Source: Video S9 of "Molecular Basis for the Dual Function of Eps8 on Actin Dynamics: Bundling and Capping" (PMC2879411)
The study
The authors ask which parts of the actin-binding protein Eps8 cap the growing ends of actin filaments and which bundle filaments, and test mutants of each activity in purified systems, cultured cells and C. elegans.

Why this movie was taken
It belongs to a set comparing PIP2-rich endomembrane vesicles in cells given wild-type Eps8, Eps8 mutants or GFP alone; this one is wild-type. Mouse embryo fibroblasts lacking eps8 were co-microinjected to express Myc-tagged phosphatidylinositol 4,5 kinase (used to generate PIP2-rich vesicles), lifeact-cherry, and Eps8 (the caption says residues 648–821, wild-type; the related figure legend describes GFP fusions). Only lifeact-cherry, which labels F-actin, is shown, in red. Single panel, spinning disk confocal, 100× objective. Across the set, frames were taken every 3.3 to 7.1 s for 5 min in total; the exact interval here is not given. No clock or scale bar is visible in the supplied frames.

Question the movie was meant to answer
In eps8-null cells given wild-type Eps8, do the PIP2-rich vesicles move, how fast, and how is F-actin arranged while this happens?

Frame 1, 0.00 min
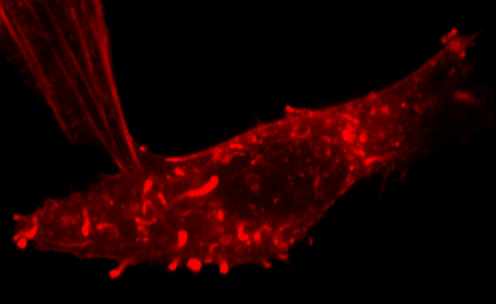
The injected fibroblast has turned its endomembranes into actin-assembling particles. The expressed kinase makes PIP2, and in other cells PIP2-rich vesicles are known to recruit N-WASP, which activates Arp2/3 to nucleate branched filaments at the membrane. Barbed ends growing against the vesicle push it forward and leave a comet tail, which disassembles from behind and returns its monomers. Capping keeps this efficient: it stops older filaments, so growth stays focused on new, short branches at the surface, while bundling would instead align filaments. Eps8 can do both, so restoring wild-type Eps8 to null cells tests how that combination affects vesicle movement and tail structure.

Actin in this cell is already heavily committed to such structures. Lifeact marks many short rods, hooks and curved comets, and the largest, beside a dim area that is probably the nucleus, is dense at one blunt end and thins toward the other. If it is a propulsive tail, its vesicle should sit at the blunt end, but the vesicles are unlabelled and one frame cannot show motion. Dense knobs also project from the cell margin, perhaps vesicles pushing out the plasma membrane. The neighbouring cell keeps long parallel stress fibres, whereas this one has few beyond its concave edge, perhaps because the comets compete for actin.

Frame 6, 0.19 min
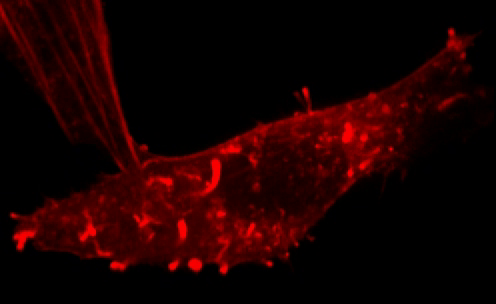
The comets are now clearly propulsive: actin is adding at the blunt, dense ends while older network is lost behind. The largest comet advances blunt end first, turning from its approach to the probable nucleus to run along its edge. Its former front becomes the bend in the tail, and the thin rear fades roughly where it was laid down, as expected if filaments stay anchored in the cytoplasm while the unseen vesicle is pushed away from them. A smaller comet to its left also turns sharply, trailing a thin tail that soon fades. The turns probably reflect uneven pushing across the vesicle or deflection by the nucleus. Assembly and disassembly thus seem to be kept close in pace, but this cell alone cannot show what Eps8 contributes.

Motility is uneven: a short rod nearer the lower margin barely advances, and several knobs there stay put, perhaps held back by the membrane. By contrast, a knob-tipped protrusion on the concave edge swings outward to stand nearly upright.

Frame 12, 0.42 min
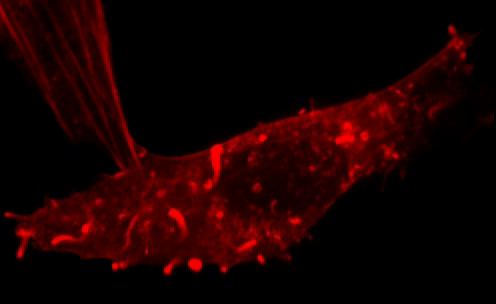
The actin comets keep treadmilling, and the cell edge now acts as a load on the largest one. Its blunt head runs straight to the concave margin, then nearly stops and broadens without visibly pushing the edge out. Tension in the cortex probably resists it, while assembly continues or filaments pile up behind the stalled vesicle.

Speed and tail form differ between comets. A thin one leaves the lower margin, turns sharply inward and travels far, its tail soon fading, whereas the dense short rod creeps forward and bends. I had called that rod almost stationary; it is only slow. Thicker tails may mean heavier nucleation or greater drag, though one cell cannot tie this to Eps8.

Some margin knobs do push outward: one lower knob and the protrusions at the cell's left tip lengthen, while a large round knob stays put. The upright protrusion loses its actin-rich tip and dwindles to a stub, probably because assembly there ceased, although it may have left the focal plane.

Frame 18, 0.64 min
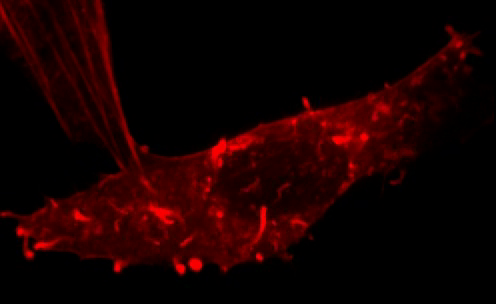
Stalling and propulsion now separate clearly: the largest comet shrinks because its rear keeps disassembling while its front gains no ground. Its dense head stays pressed against the concave margin, tilting slightly along it, and the tail disappears back to a stub. The load or a fall in nucleation may have slowed assembly.

Unobstructed comets keep running. A second dense rod, closer to the lower margin than the slow one, lengthens, curves toward the probable nucleus and picks up pace, so a dense tail does not by itself mean slow travel. Near the left tip, another comet drives to the margin as its tail thins. The slow dense rod bends over toward the thin comet, and the two converge head-on, then merge into a forked mass while their old tails fade; whether they collided or passed at different heights is unclear.

On the concave edge, a knob-tipped protrusion abruptly reappears and swings upright again, so the earlier loss was probably movement out of focus rather than halted assembly.

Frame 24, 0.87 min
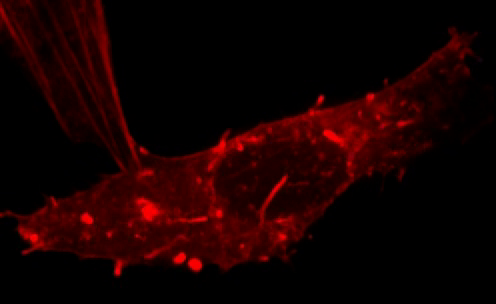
Unobstructed comets keep converting actin turnover into travel, now even across the probable nucleus. The dense rod crosses well into that dim region, veering partway and then running straight; its bend stays near where it formed, so the tail remains anchored while new filaments add at the front. Its vesicle is presumably passing above or below the nucleus, which deflects it less than I suggested.

The forked mass comes apart: one comet leaves toward the nuclear edge with a straight, thinning tail, while a compact actin cluster stays behind. The two comets therefore had not lastingly fused.

At the concave margin, the stalled head shrinks as a thin spike extends outward from it, so the cortex has probably yielded locally, perhaps to bundled filaments or a thin vesicle tail. Further along, two protrusions briefly stand as a V before one fades, so my earlier "swinging" protrusion may have been several appearing in turn. One lower knob withdraws toward the cell while its round neighbour stays put.

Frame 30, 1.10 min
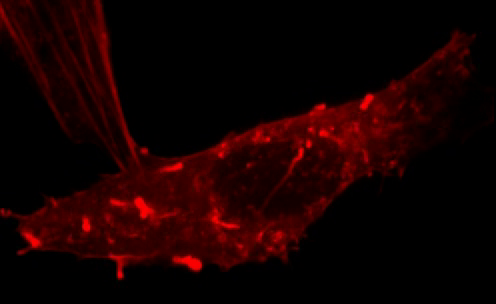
The comets keep moving by adding actin at the front, and the one over the probable nucleus now shows turnover directly: its dense head advances and kinks while the tail stays in place and dims evenly into a long, thin trail. Disassembly is therefore spread along the older network, not confined to its end. The head also slows partway, perhaps because it is nearing the far nuclear edge.

The comet leaving the forked mass reaches the near edge, turns and runs along the lower border as its old straight tail disappears, so the nucleus, or the denser cytoplasm beside it, probably does deflect some vesicles. The cluster left behind was not simply inert: it separates into arms on both sides, suggesting several actin-assembling vesicles within it.

A brighter, longer comet runs just beneath the concave margin instead of pushing through it. Further along, one spike collapses to a knob while a neighbouring knob lengthens into a rod. Near the lower margin, the smaller knob elongates and meets its round neighbour, which still barely moves.

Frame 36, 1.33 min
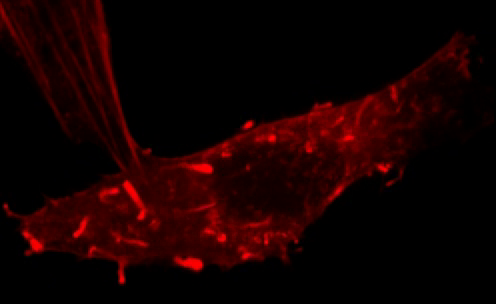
The compact actin cluster resolves into separate comets, supporting the idea that it held several actin-assembling vesicles. Its thick part becomes a straight rod: the upper end advances toward the neighbouring cell while the hooked base barely moves, so assembly there outpaces disassembly. The left-hand comet curls through a near U-turn and heads back toward the rod as its old tail fades, perhaps because pushing on its vesicle is uneven; nothing visible blocks it. A thin comet runs the other way, toward the probable nucleus.

Under the concave margin, another comet reaches the nuclear edge, its blunt head dense and its tail tapering. Over the nucleus, the long trail has disappeared within seconds, leaving small actin spots at the far edge, so network remains only where assembly renews it. The comet along the lower nuclear border also dims, through disassembly or a change of height.

A rod at the concave margin thins into a faint inward streak, and a new knob appears elsewhere on that edge, while the large round knob opposite remains stalled.

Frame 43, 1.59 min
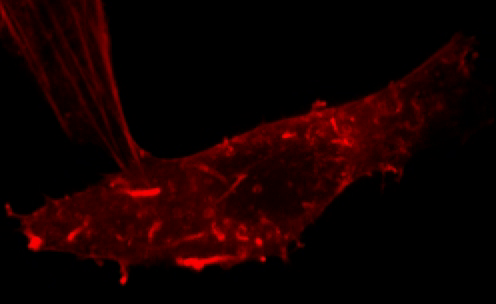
The comets keep replacing their own tracks, and at least one new comet seems to form. Between the straight rod and the lower margin, a faint ring of actin becomes a dense spot, then stretches into a curved tail. This fits an actin shell around a vesicle breaking symmetry so that assembly pushes from one side, though a comet pointing along the viewing axis and then tipping into the plane would look similar.

The U-turning comet meets the upper end of the rod. The rod's old shaft disappears, and a dense comet emerges heading toward the nucleus while a hooked remnant fades; they probably crossed, but which vesicle leads the new comet is uncertain.

The thin comet runs straight over the nucleus. The blunt one from the concave margin follows obliquely but narrows and dims, through weaker nucleation or a change of height.

At the lower margin, another comet lengthens along the edge into the stalled knob pair, forming a continuous actin band. A bright protrusion beyond the concave edge leans over and vanishes within seconds.

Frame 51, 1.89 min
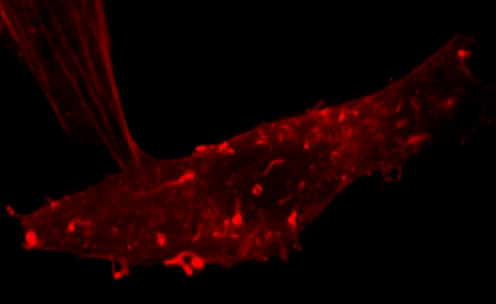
Actin keeps driving vesicles while laying down tracks that record each turn. The comet emerging near the neighbouring cell heads steadily toward the nucleus, its wavy tail staying put and thinning behind it. Over the nucleus, the thin comet veers several times and keeps each recent bend, so its pushing is probably uneven; nothing visible blocks it.

A faint actin ring there sharpens but does not travel or grow a tail. It may be a vesicle with a shell still pushing equally on all sides, or a comet seen end-on. The curved comet I read as symmetry breaking fades, and a dense spot appears nearby, which makes a change of height more plausible there.

Two thick-headed comets appear at the lower nuclear border, and the right-hand one slows near the cell edge. The marginal band shortens, curls into a loop, then opens with an arm along the edge, probably a vesicle circling within the cortex's resistance. On the concave edge, a new rod quickly extends to join the existing knobs.

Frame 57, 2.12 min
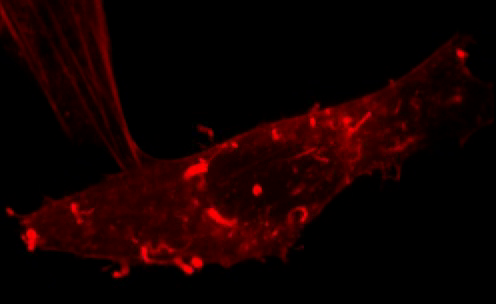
The nuclear border seems to steer some thick comets, while thin ones still cross the nucleus, probably above or below it. The comet arriving from the neighbouring cell's side reaches the border and broadens there as its old tail fades, then begins to nose onto the nucleus. A thin comet runs in from the concave margin to meet it, so the broad mass may hold more than one vesicle. On the lower border, another comet turns sharply and runs along the edge: its leading end advances while its rear stays nearly fixed, so assembly exceeds loss and the dense part lengthens. Meanwhile a thin comet runs almost straight to the far side.

Near the opposite cell edge, the comet that had slowed curls into a nearly closed loop rather than stalling, so its vesicle kept being pushed, probably off-centre.

The actin ring over the nucleus fills into a dense spot without moving. Actin may be thickening around the vesicle, or its top or bottom may be entering focus; symmetry has not visibly broken.

At the lower margin, the loop straightens, a small comet joins it, and its free end turns inward. A fragment beyond the concave edge is probably a protrusion tip with its stalk out of focus.

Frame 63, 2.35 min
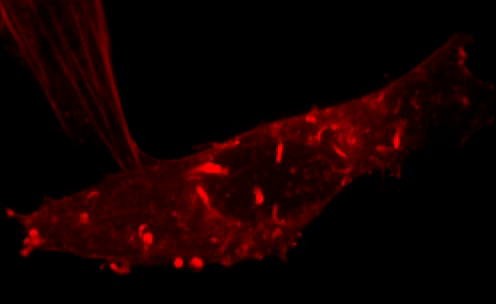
The comets keep steering themselves, and the nucleus directs them only loosely. The thick comet at the near border pushes on: its head arcs over the nucleus while its rear fades. The lower-border comet, by contrast, hugs the nuclear edge, curving round it as its old tail thins. A third comet leaves the concave margin and crosses inward as a short rod, its link to the edge dissolving.

Near the opposite edge, the loop closes, then opens as its vesicle escapes, first along the border, then turning over the nucleus. The ring fades within seconds, so a turning vesicle need not stay trapped.

The stationary actin spot stretches into a short rod, mostly from one end. That fits one-sided assembly after symmetry breaking, or an end-on comet tipping into plane.

At the lower margin, the band disappears as a dense spot with a hooked tail appears inward, while the knob pair rounds up and separates, probably through tail loss or reorientation.

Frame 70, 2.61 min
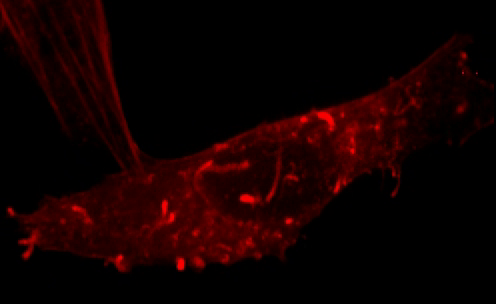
Comet density is only loosely tied to how fast the vesicle moves. As the thick comet runs almost straight over the nucleus, its dense mass is replaced by a longer, thinner, dimmer tail, yet its front does not speed up. The network it laid down near the border loses about half its actin signal in roughly 15 s, and probably less is now added at the front, though a change of height could contribute. The rod from the concave margin lengthens and thins as it crosses, its tail staying anchored; its front does gain some speed, so there assembly may be spread over more track.

The lower-border comet still follows the nuclear edge, leaving a curved tail, and its head reaches the thick comet's rear without visibly deflecting that comet. The vesicle from the opposite edge crosses inward and ends in a small hook.

The formerly stationary actin spot turns, stretches and creeps toward the near border with a faint trail behind, strengthening the case for one-sided assembly, though not excluding an end-on comet tipping over.

The hooked cluster near the lower margin opens into two comets heading inward, so it probably held two vesicles. A knob-tipped protrusion lengthens from the opposite edge, and one of the stalled knobs elongates, showing that some marginal sites can still push outward.

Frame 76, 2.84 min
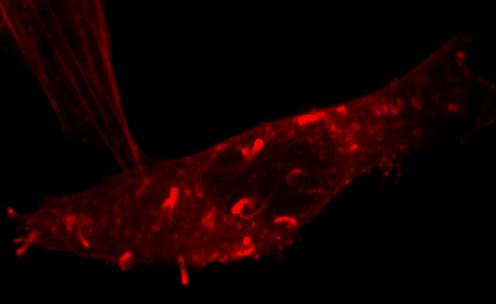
One vesicle's dense tail re-forms as it turns and then slows, so slowing may thicken a tail even though this comet's earlier thinning came without a gain in speed. The comet that had thinned over the nucleus veers toward the concave margin, its front brightening as it slows, and shortens into a thick, bright head while its long track fades. It meets a smaller actin spot there, so the V it forms may contain two vesicles, which would also add actin.

The slow dense comet lengthens and curves toward the lower nuclear border. The faster thin one runs down beside it, then hooks beneath it, perhaps deflected by its network, though they may lie at different heights. The small hook rounds into a ring, then opens into a fading arc, consistent with a vesicle circling tightly, although a shell in changing focus is possible. A persistent spot nearby stretches into a curved rod, probably starting one-sided propulsion.

At the lower margin, the elongating knob becomes an outward rod with a dense tip, so assembly there now overcomes membrane resistance. By contrast, a comet beneath the concave edge turns along it and slows without deforming it.

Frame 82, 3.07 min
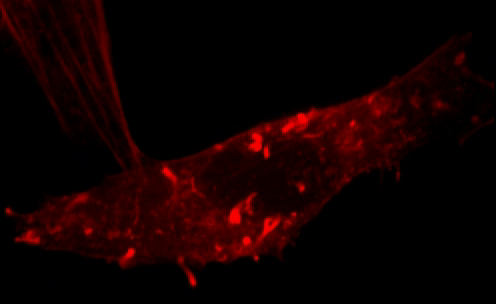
The comets keep exchanging old network for new, and close encounters redirect or rearrange them more than they stop them. The marginal band near the lower edge becomes a straight comet that runs inward and meets the curved rod at the nuclear border, whose own tail shortens as the two form a V. A nearby round actin spot stays put, so assembly there remains balanced or its vesicle is held.

The slow dense comet creeps away from the nucleus while the thin loop beside it fades and a forked arm appears at its rear, probably the thin comet's vesicle leaving. From the V near the concave margin, a small comet detaches toward the nucleus, supporting two vesicles there.

Over the nucleus, the fading arc closes into a ring again and then concentrates into a spot on one side, fitting a circling vesicle or an uneven shell.

Another comet runs toward the neighbouring cell and turns near the concave edge. The comet lying along that edge lengthens, then resolves into two dense parts, while the outward rod opposite leans over and lengthens slightly.

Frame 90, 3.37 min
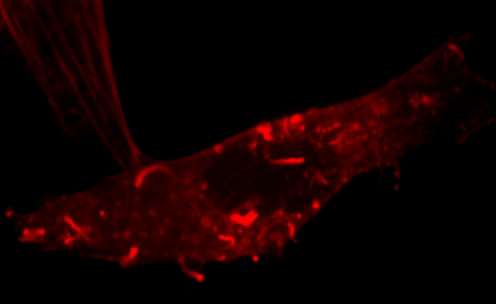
Free comets still turn sharply without losing propulsion, which again points to off-centre pushing, with the cell margin perhaps guiding one of them. The comet near the neighbouring cell runs along the concave edge, then bends smoothly back into the cytoplasm, its tail marking the arc as it thins. The small comet released from the V hooks over the nucleus, then runs straight across, with a dense front part and a fading track behind. This strengthens the case for a separate vesicle.

At the lower nuclear border, the slow dense comet barely travels but broadens sideways into a V-shaped mass while its thin loop dissolves. Probably assembly continues under drag, or a second vesicle shares the network. The neighbouring V opens into a long arc that fades within seconds, leaving a short comet near the opposite edge.

The round actin spot dims beside a hooking comet, so its apparent balance did not last, unless it left focus. The outward rod's tip bends sideways as its base thins, so the vesicle presumably there is still being pushed beneath the membrane.

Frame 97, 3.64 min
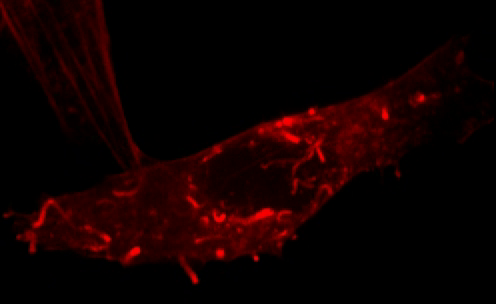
Free comets keep running but do not turn with a fixed bias. The one near the neighbouring cell reverses its curvature, making an S as its old arc fades, so the off-centre push probably shifts with time. At the left tip, a comet runs straight to the margin, then turns sharply back toward the tip without denting the edge, so here the cortex seems to redirect the vesicle rather than stall it.

Over the nucleus, the thin comet veers toward the far border and meets other actin there. A second trail lengthens toward the junction and a dense arm emerges beyond it, leaving a cross. Which vesicle leads that arm is uncertain, and they may lie at different heights.

The slow V-shaped mass loses one arm and stretches along the lower nuclear border, its dense head advancing ahead of a thinning tail, so one-sided propulsion now dominates. The concave-margin cluster sends a thick comet inward. The outward rod straightens without clear lengthening, so its bent tip probably reflected flexing rather than a lasting turn.

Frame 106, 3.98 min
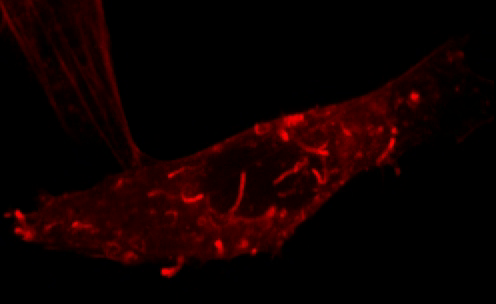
Actin assembly relaunches a vesicle that had been turning in place, while a neighbour stalls. At the lower nuclear border, the small U-shaped comet straightens into a rod, then runs across the nucleus in a shallow curve as its rear dims. Pushing has probably become more evenly aligned behind its vesicle. The dense comet beside it hardly advances and loses its tail, so the one-sided propulsion I inferred was brief.

At the far border, the cross sorts into separate comets: one arm lengthens and hooks back, while another dense spot becomes a rod heading across the nucleus. The thick comet from the concave margin runs into this area. At the near border, converging comets form a Y, then one turns sharply toward the nucleus.

At the left tip, the redirected comet becomes compact clumps as its tail fades, without clearly moving the edge. The outward rod swings and bends toward that tip, with a dense end on a thinning stalk; its vesicle may be pushing sideways, or the weakened shaft may be buckling.

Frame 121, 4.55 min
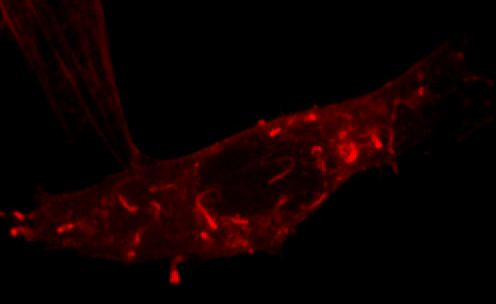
The vesicles keep being driven around curves by actin assembly, and curling now proves reversible. The comet at the near nuclear border moves onto the nucleus, closes into a loop, then runs out as a dense rod toward the lower border while the loop fades. Its push was probably off-centre and then realigned. A thin comet crossing from the far side reaches this loop and disappears into it or loses its actin.

The relaunched comet turns sharply, runs toward the far border, then hooks back as it dims, so the more even alignment I inferred was brief. Near that border, one comet curls into a small ring, while another reaches the cell edge and turns along it. The thick comet slows and rounds into a ring with a dim centre, perhaps actin enclosing its vesicle or a tight turn.

The outward rod abruptly straightens and points away from the cell, so its bend was probably reversible flexing or pivoting, rather than lasting buckling.

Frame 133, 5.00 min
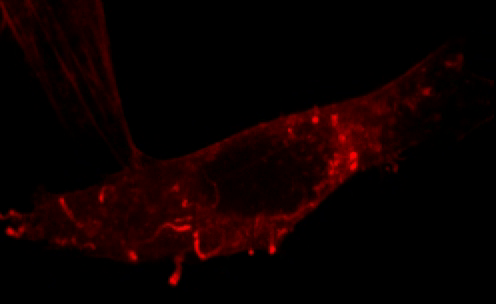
The two comets that reach the lower margin show that the cortex can either redirect or hold a vesicle. The rod released from the loop curves down to the edge, then turns sharply back inward without denting it, its dense new arm rising while the old arc fades. The lower-border comet also bends to the margin, but ends as a dense spot there with a thin, straight tail, so it has probably just begun to stall.

Over the nucleus, the hooked trail bends once more and dissolves, while a new thin comet crosses from the near border. Another runs from near the lower margin to that border, trailing a wavy tail. The thick ring breaks into separate spots, favouring several vesicles over one enclosed vesicle.

Thus propulsion persists to the end, with dense fronts and anchored, turning-over tails. This one cell given wild-type Eps8 supports motility, but that does not show motility depends on Eps8; its contribution needs measured comparison with the mutant and GFP cells.

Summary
This fibroblast turns actin assembly into vesicle movement. In other cells, vesicles made with N-WASP move on actin comets (PMC2921345), and PIP2 is thought to act through N-WASP and Arp2/3; here, the unseen vesicles presumably sit at the dense comet fronts, where new filaments push on the membrane. The older network stays where it was laid down and disassembles along its whole length: at fixed points on the nuclear trail (0.68–1.33 min), signal halves within about 7–14 s of the front passing. In reconstituted systems, capping confines growth to a zone at the propelled surface (PMC2738636) and also promotes Arp2/3 nucleation (PMC8429771).

The largest comet turns at 0.19 min, then stalls at the concave margin and loses its tail by 0.64 min. Others cross the nuclear area or follow its border (2.12–2.84 min), curl into loops that later open (2.35 and 4.55 min), and gather in clusters that separate. The margin holds some vesicles, turns others back (3.64 and 5.00 min), and is pushed out by a few, as in the rod present from 2.84 min to the end. Propulsion lasts all 5 min; the overall dimming, shared by the neighbouring cell, is probably bleaching.

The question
The movie answers it partly. Vesicles almost certainly move, because actin comets travel front first with anchored, fading tails throughout (clearest at 0.19, 1.10, 2.35–2.84 and 3.37 min), although the vesicles themselves are unlabelled. The file repeats every third image, leaving about 90 distinct ones, so the true interval is about 3.4 s. Absolute speed still lacks a scale, but fast fronts cover one nuclear length in about 45 s and a slow dense one in about 95 s. If the nucleus is 15–20 µm long, an assumption, that is roughly 0.3–0.5 and 0.15–0.2 µm/s; others stall. F-actin forms dense heads with tapering straight, curved or looped tails, plus marginal rods and knobs. Filament organisation within tails is unresolved. Comets also move in the companion cells given GFP alone or the Eps8 mutants, so Eps8 is not required for motility; whether it changes speed or tail form needs calibrated measurements in many cells.

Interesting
1. Tail density and speed are related, but not simply. Across five tracked comets, slower ones carry denser heads, and one rod thins as it speeds up over the nucleus (2.35–2.61 min). Yet the thick comet thins without speeding up (2.23–2.61 min), then thickens as it turns and slows (2.84 min). Nucleation, focus and track spreading may all contribute. Moderately sure. Test: track labelled vesicles in 3D and correlate speed with lifeact and Arp2/3 intensity.

2. Comet curvature reverses and loops open (3.64 and 4.55 min). The push may shift around the vesicle as nucleation sites or capped filaments redistribute. Comets also hook and loop in the cell given Eps8 lacking both activities, so curling needs neither. Sure of the turns, unsure of the cause. Test: image N-WASP on the vesicles, and compare curvature persistence across the Eps8 mutants.

3. The neighbouring cell, also lifeact-positive, keeps stress fibres and shows no obvious comets, while the comet-filled cell has few fibres. Comets might compete for actin, but the companion GFP and bundling-mutant cells hold comets and long fibres together, so comets alone need not remove fibres. Kinase level or cell state may matter more. Low confidence. Test: measure Myc-kinase and stress fibres in many cells, then inhibit Arp2/3 and see whether fibres return.

